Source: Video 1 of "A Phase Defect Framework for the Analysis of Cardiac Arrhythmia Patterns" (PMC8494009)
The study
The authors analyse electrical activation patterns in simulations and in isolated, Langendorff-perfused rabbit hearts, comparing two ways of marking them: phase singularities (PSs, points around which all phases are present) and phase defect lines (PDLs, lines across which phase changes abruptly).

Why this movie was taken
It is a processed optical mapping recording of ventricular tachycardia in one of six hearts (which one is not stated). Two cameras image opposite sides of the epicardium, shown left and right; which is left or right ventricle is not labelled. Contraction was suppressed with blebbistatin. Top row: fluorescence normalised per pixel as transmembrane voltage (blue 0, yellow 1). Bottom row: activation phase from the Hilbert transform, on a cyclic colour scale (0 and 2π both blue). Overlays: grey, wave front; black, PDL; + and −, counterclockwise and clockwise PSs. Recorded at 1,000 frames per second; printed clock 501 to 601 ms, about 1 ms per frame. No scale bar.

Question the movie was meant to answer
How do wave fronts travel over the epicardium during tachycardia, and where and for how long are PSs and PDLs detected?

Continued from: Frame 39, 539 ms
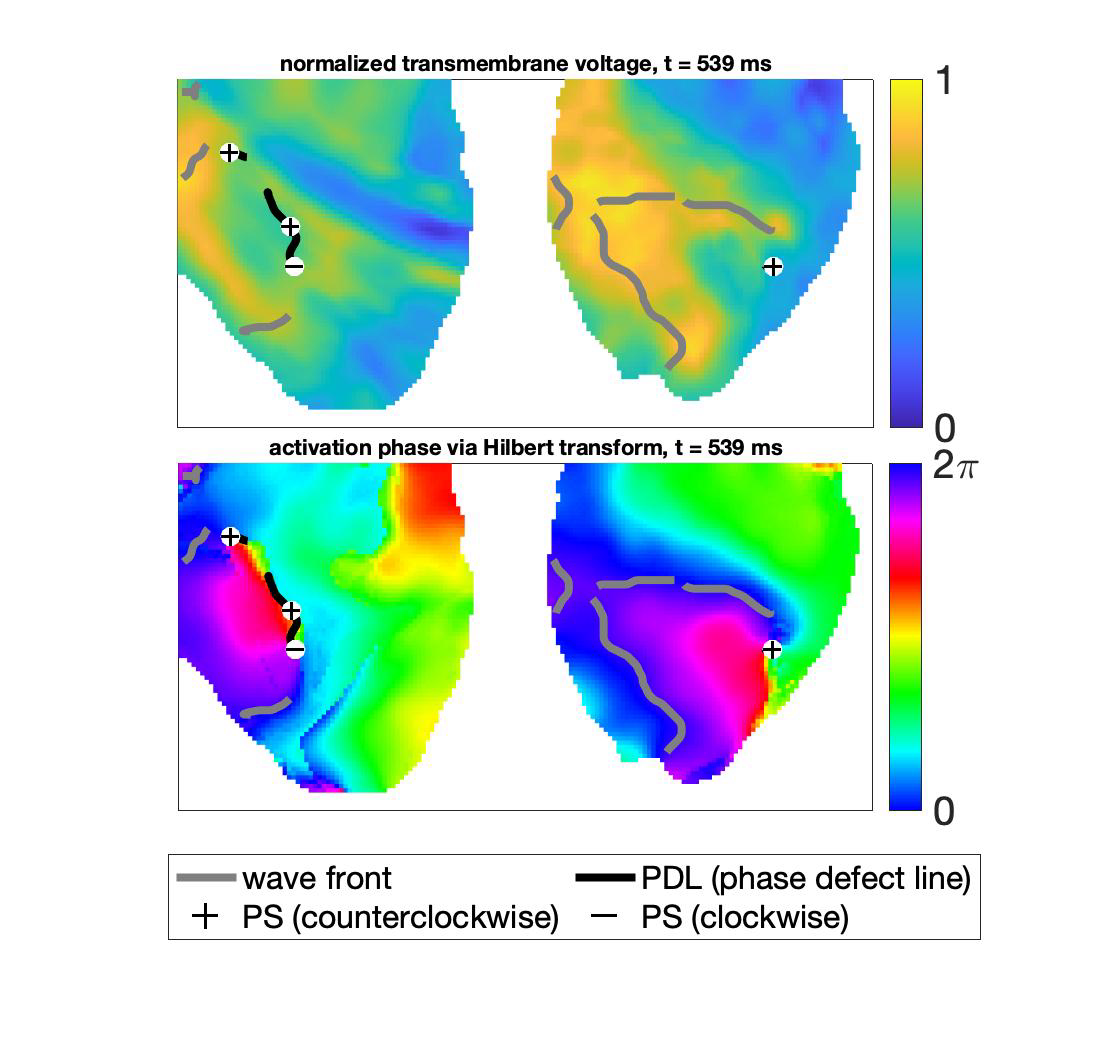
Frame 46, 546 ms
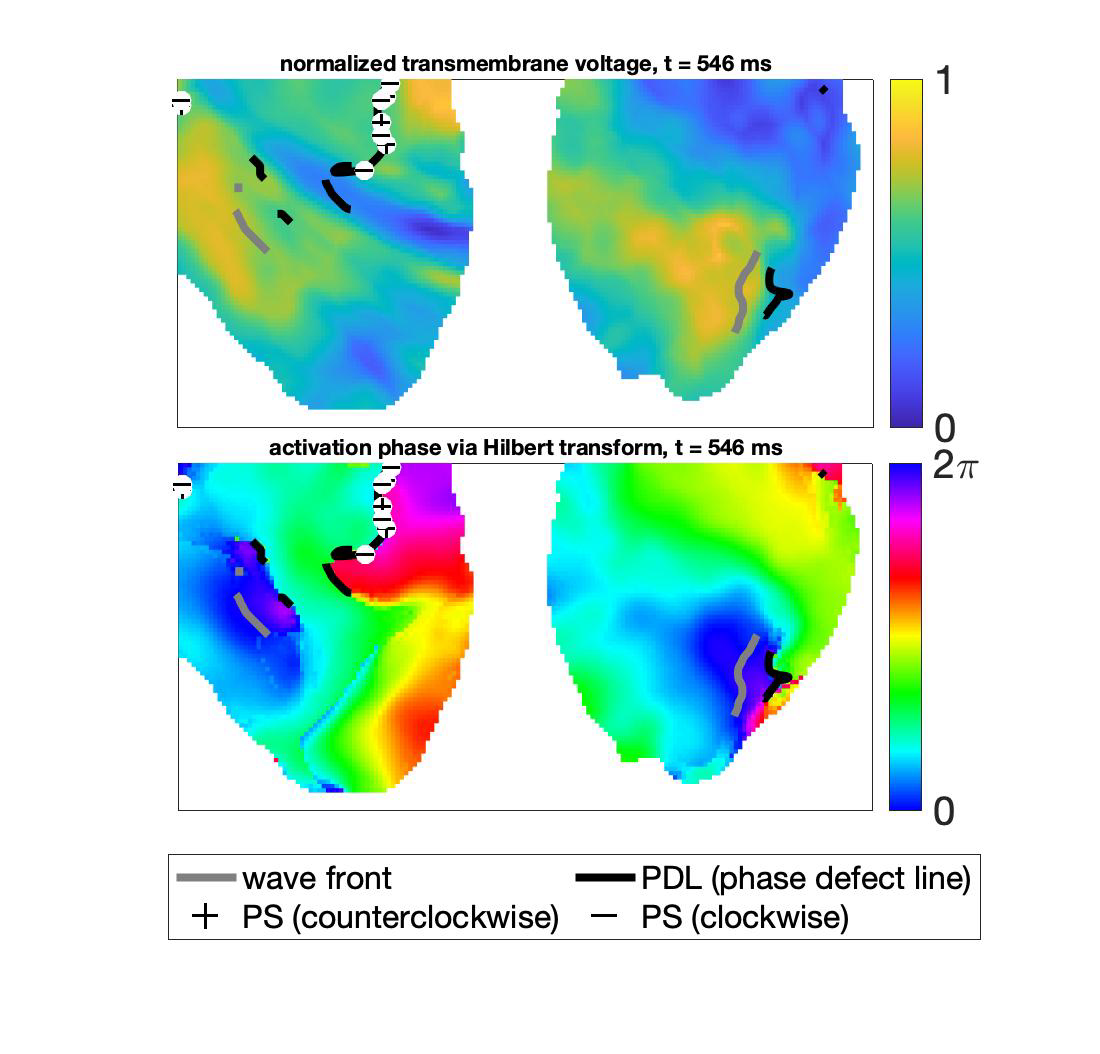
In the left view, the corridor is re-excited, but the wave weakens as it goes, so the figure-of-eight pathway completes roughly one cycle only near the lateral edge. The basal and apical fronts join along that edge by 541 ms, then move inward as one shortening front toward the inner-side PDL. Edge myocytes rise by about 0.6 of their normalised range, those near the inner border by only about 0.15, and those beyond not at all, as expected when a wave runs into partly refractory tissue or spreads only passively. That PDL spans the corridor's inner border, then breaks up and loses its PSs by 546 ms, probably as phases on its two sides converge. At the opposite basal edge, late-phase myocytes begin depolarising, as around 507 ms, suggesting a cycle a little over 40 ms. A new PDL separates them from recovering neighbours, probably still refractory. The alternating PSs crowding it look like markers of one extended boundary, not several rotors.

In the right view, the merged wave shrinks onto the last late-phase pocket while basal myocytes repolarise. The counterclockwise PS gives way to changing PSs, then a PDL alone, with recovering tissue beyond. This favours block and weakens the sustained rotation I considered plausible at 532–539 ms.

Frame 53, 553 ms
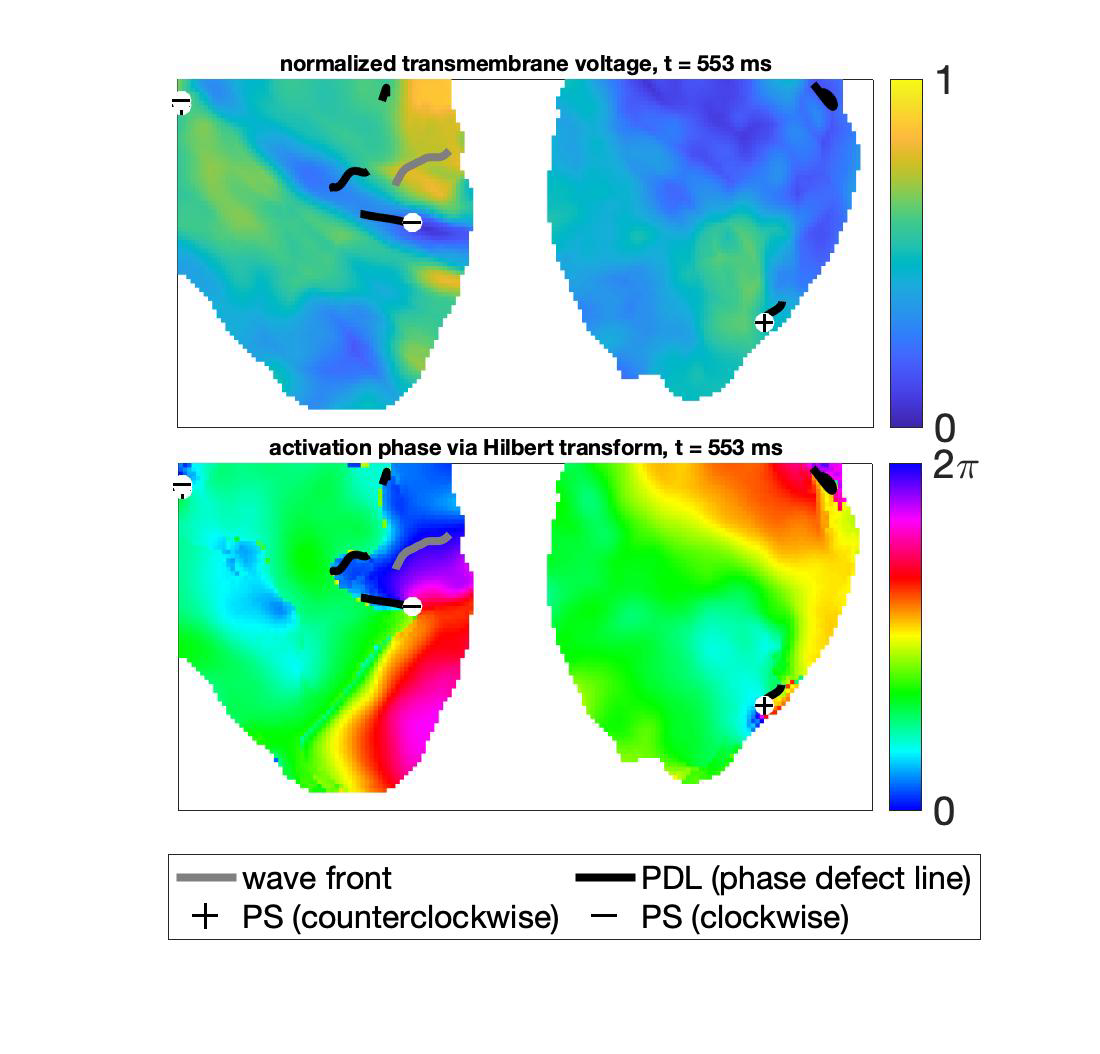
In the left view, the re-excited corridor seems not to have passed its wave on, so the figure-of-eight may stop after about one circuit. Its front vanishes by 548 ms at the inner border and its myocytes repolarise. The oblique band beyond, which fired at the same point last cycle (about 513 ms), shows no new upstroke. Through most of its length it stays at intermediate voltage, around 0.5–0.6 of its range, and keeps declining slowly, so its myocytes have not finished repolarising from that activation and are probably still refractory, although a deeper route cannot be excluded.

The wave from the opposite basal edge instead advances apically, its front contour visible from 548 ms. A PDL wraps its inner and apical sides against recovering tissue, consistent with block. The crowded PSs largely vanish by 551 ms, leaving a clockwise PS at the PDL's apical end. Late-phase myocytes along the lateral edge beyond it are beginning to depolarise, so the wave may turn clockwise there.

In the right view, the last pocket fires, its front disappears by 549 ms, and repolarisation spreads. One counterclockwise PS remains on a shortened PDL, without a turning front. Basal myocytes near minimum voltage reach late phase, probably regaining excitability.

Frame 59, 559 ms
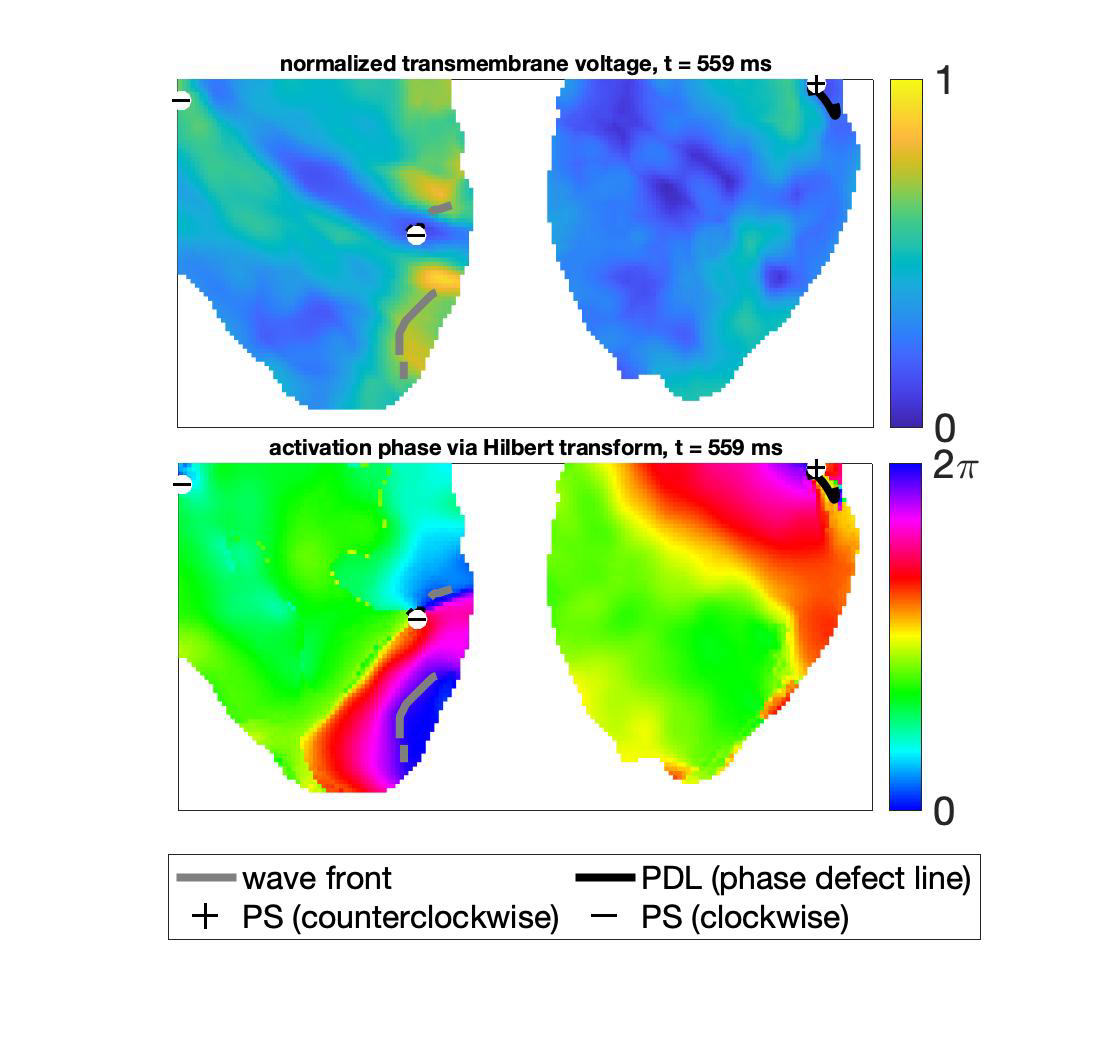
The left view now shows excitation around one turning point rather than the earlier opposite-handed pair, so the figure-of-eight has not re-formed here. The wave from the basal edge keeps moving apically on the lateral side of the clockwise PS, its front shortening toward the edge, as clockwise turning predicts. The PDL shrinks to a trace by 555 ms as phases on its two sides converge, so that stretch of block was probably temporary.

Beyond a low-voltage strip, the apical lateral myocytes fire separately and a front facing inward appears by 558 ms. The basal front has not visibly reached them, so a hidden wave surfacing is likelier than simple turning around the PS. Similar firing began around 517 ms, supporting a cycle near 40 ms. Inward lies a late-phase band, probably excitable.

In the right view, the apical counterclockwise PS disappears by 558 ms without a turning front, which argues against a rotor there. Basal myocytes start depolarising beside a persistent PDL, where a new PS appears only at 558 ms.

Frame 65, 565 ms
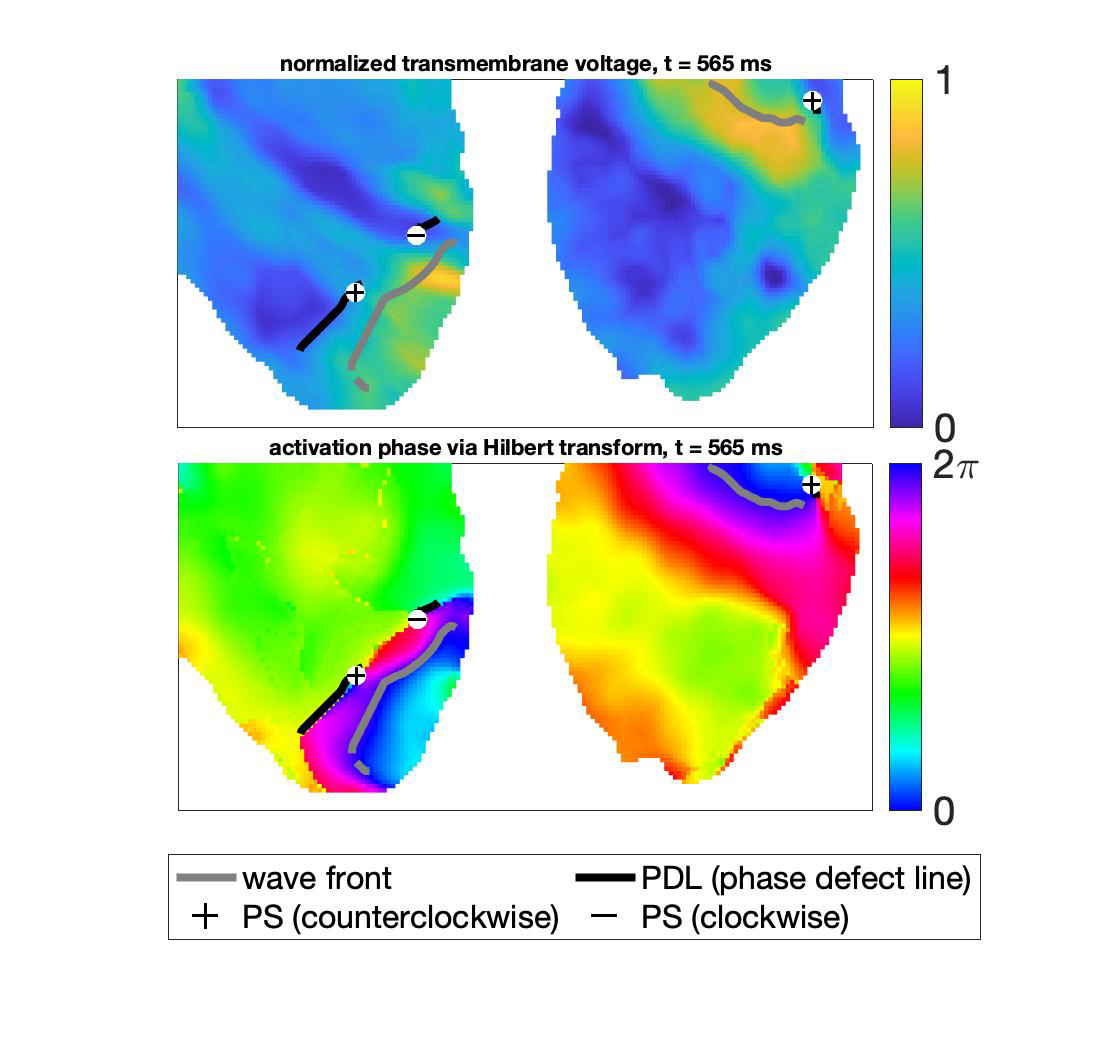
In the left view, the apical-lateral wave has become the dominant one and spreads inward. Its front lengthens until its basal end lies beside the clockwise PS. The basal front's contour vanishes at 560 ms and the myocytes behind it repolarise; the low-voltage strip between the waves reaches upstroke phase with only a modest voltage rise, suggesting weak activation. Inward, a PDL appears at 562 ms and lengthens where late-phase myocytes meet recovering neighbours, probably a new line of block. A counterclockwise PS marks its basal end at 563 and 565 ms but not 564. With the clockwise PS it may bound a new corridor, its handedness reversed because this wave comes from the opposite edge. My single-turning-point reading may therefore already be outdated, but re-entry is unproven.

In the right view, the basal wave enters at 560 ms and advances apically, much as it did around 519–527 ms, again supporting a cycle near 40 ms. Its front reaches almost to a counterclockwise PS as the PDL shrinks to a trace, consistent with turning, though only a short arc is visible.

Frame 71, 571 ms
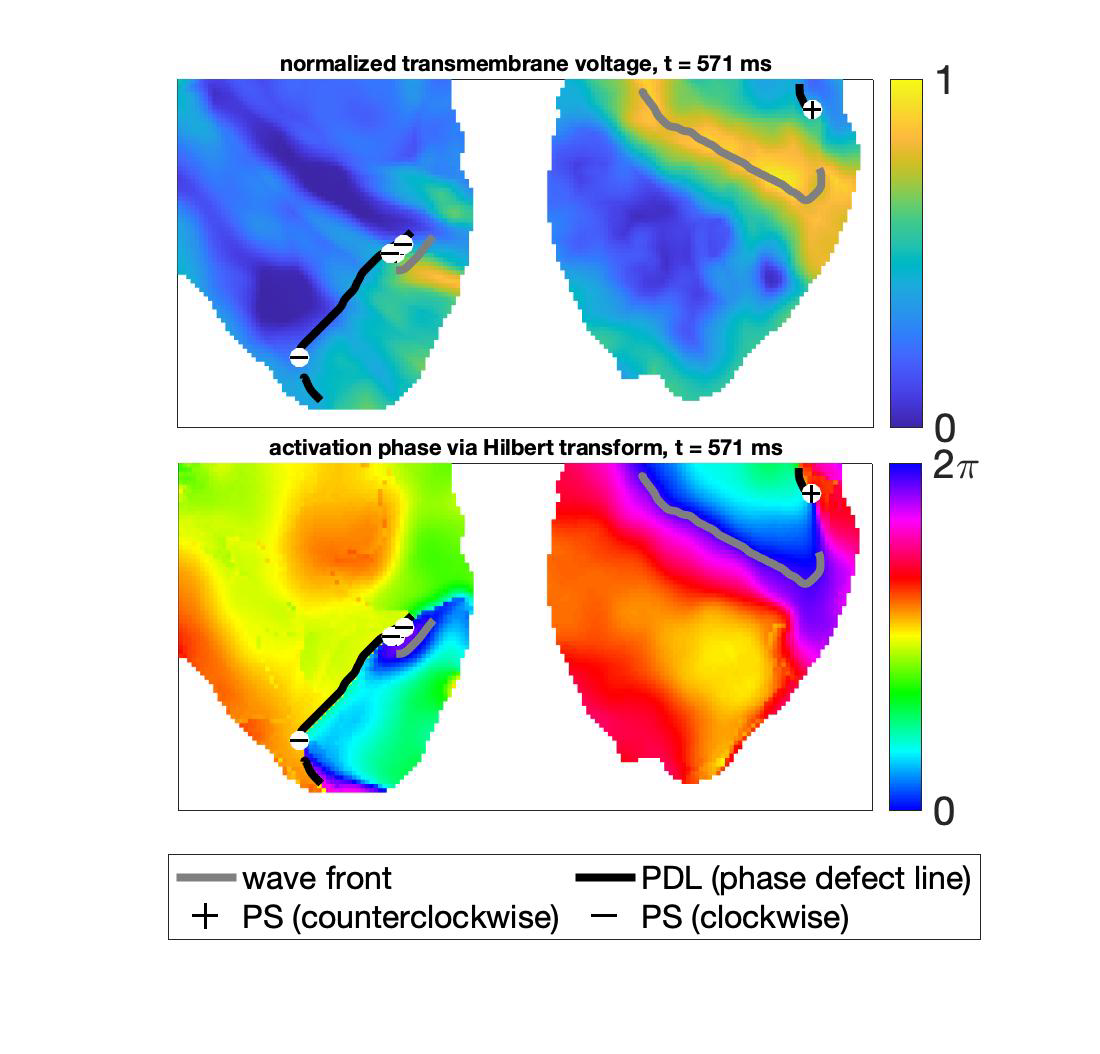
In the left view, the apical-lateral wave runs into a line of block and dies out instead of passing through a new corridor. From 566 ms the PDL joins the two PSs and extends apically, with just-excited myocytes on one side and recovering, low-voltage myocytes on the other. The voltage rise fades inward, from about a third of the normalised range at the edge to about a tenth near the PDL, and the tissue beyond does not rise. The front breaks up; its apical remnant is gone by 570 ms, and the tissue behind it moves into recovery. Only a short front persists in a shrinking late-phase pocket at the basal end. The PSs crowd together there, and the counterclockwise one is no longer distinct at 571 ms, so the corridor I suggested at 565 ms probably closed. A late-phase strip at the apical margin, beside an intermittent clockwise PS, might still offer a way round.

In the right view, the basal wave advances apically as lateral myocytes depolarise and its lateral end hooks baseward around a nearly fixed counterclockwise PS. This resembles the partial turn near 532 ms, but the PS lies much nearer the base than that one, so it is not the same anchored rotor, and the PDL regrowing from 568 ms also fits block beside the turn.

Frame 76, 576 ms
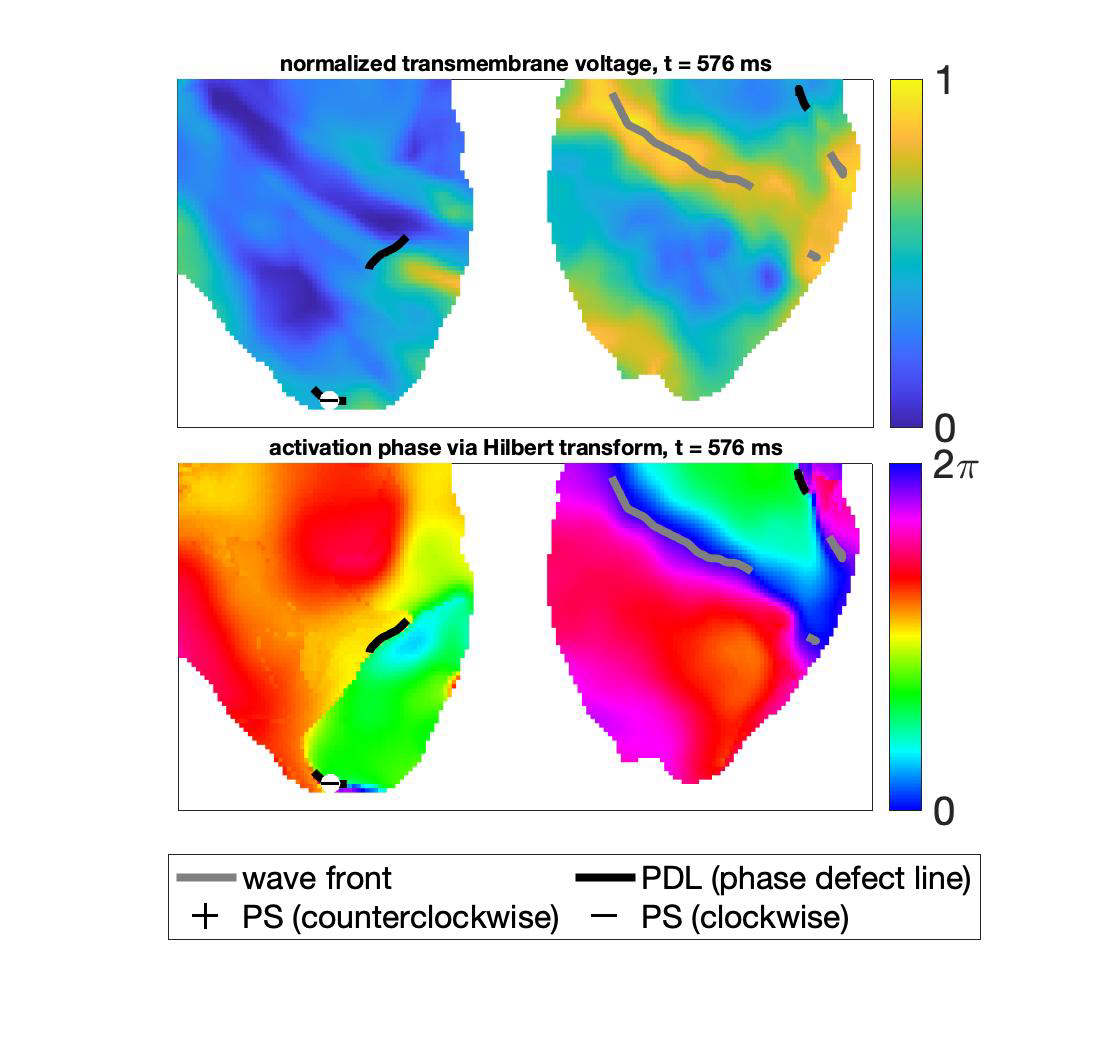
In the left view, the apical-lateral wave has failed, and no front crosses the visible myocardium. Its last front vanishes by 572 ms and the blocked myocytes recover. The PDL splits and shortens with the basal PSs gone, probably as phases converge. An intermittent clockwise PS shifts to the apical margin, but no front turns there.

Even so, myocytes along the edge that once fed the corridor reach late phase and start depolarising, about 44 ms after their previous rise began. With no visible wave reaching them, a wave from unseen epicardium or deeper muscle is likely. My figure-of-eight at 546 ms may therefore have been only the surface part of a larger circuit, or partly passive.

In the right view, the basal front still advances and apical-edge myocytes fire again, also about 44 ms after their last upstroke near 532 ms. The front breaks by 574 ms, and its lateral part dwindles at the edge instead of circling. The counterclockwise PS is lost by then and only a short PDL remains, weakening rotation there.

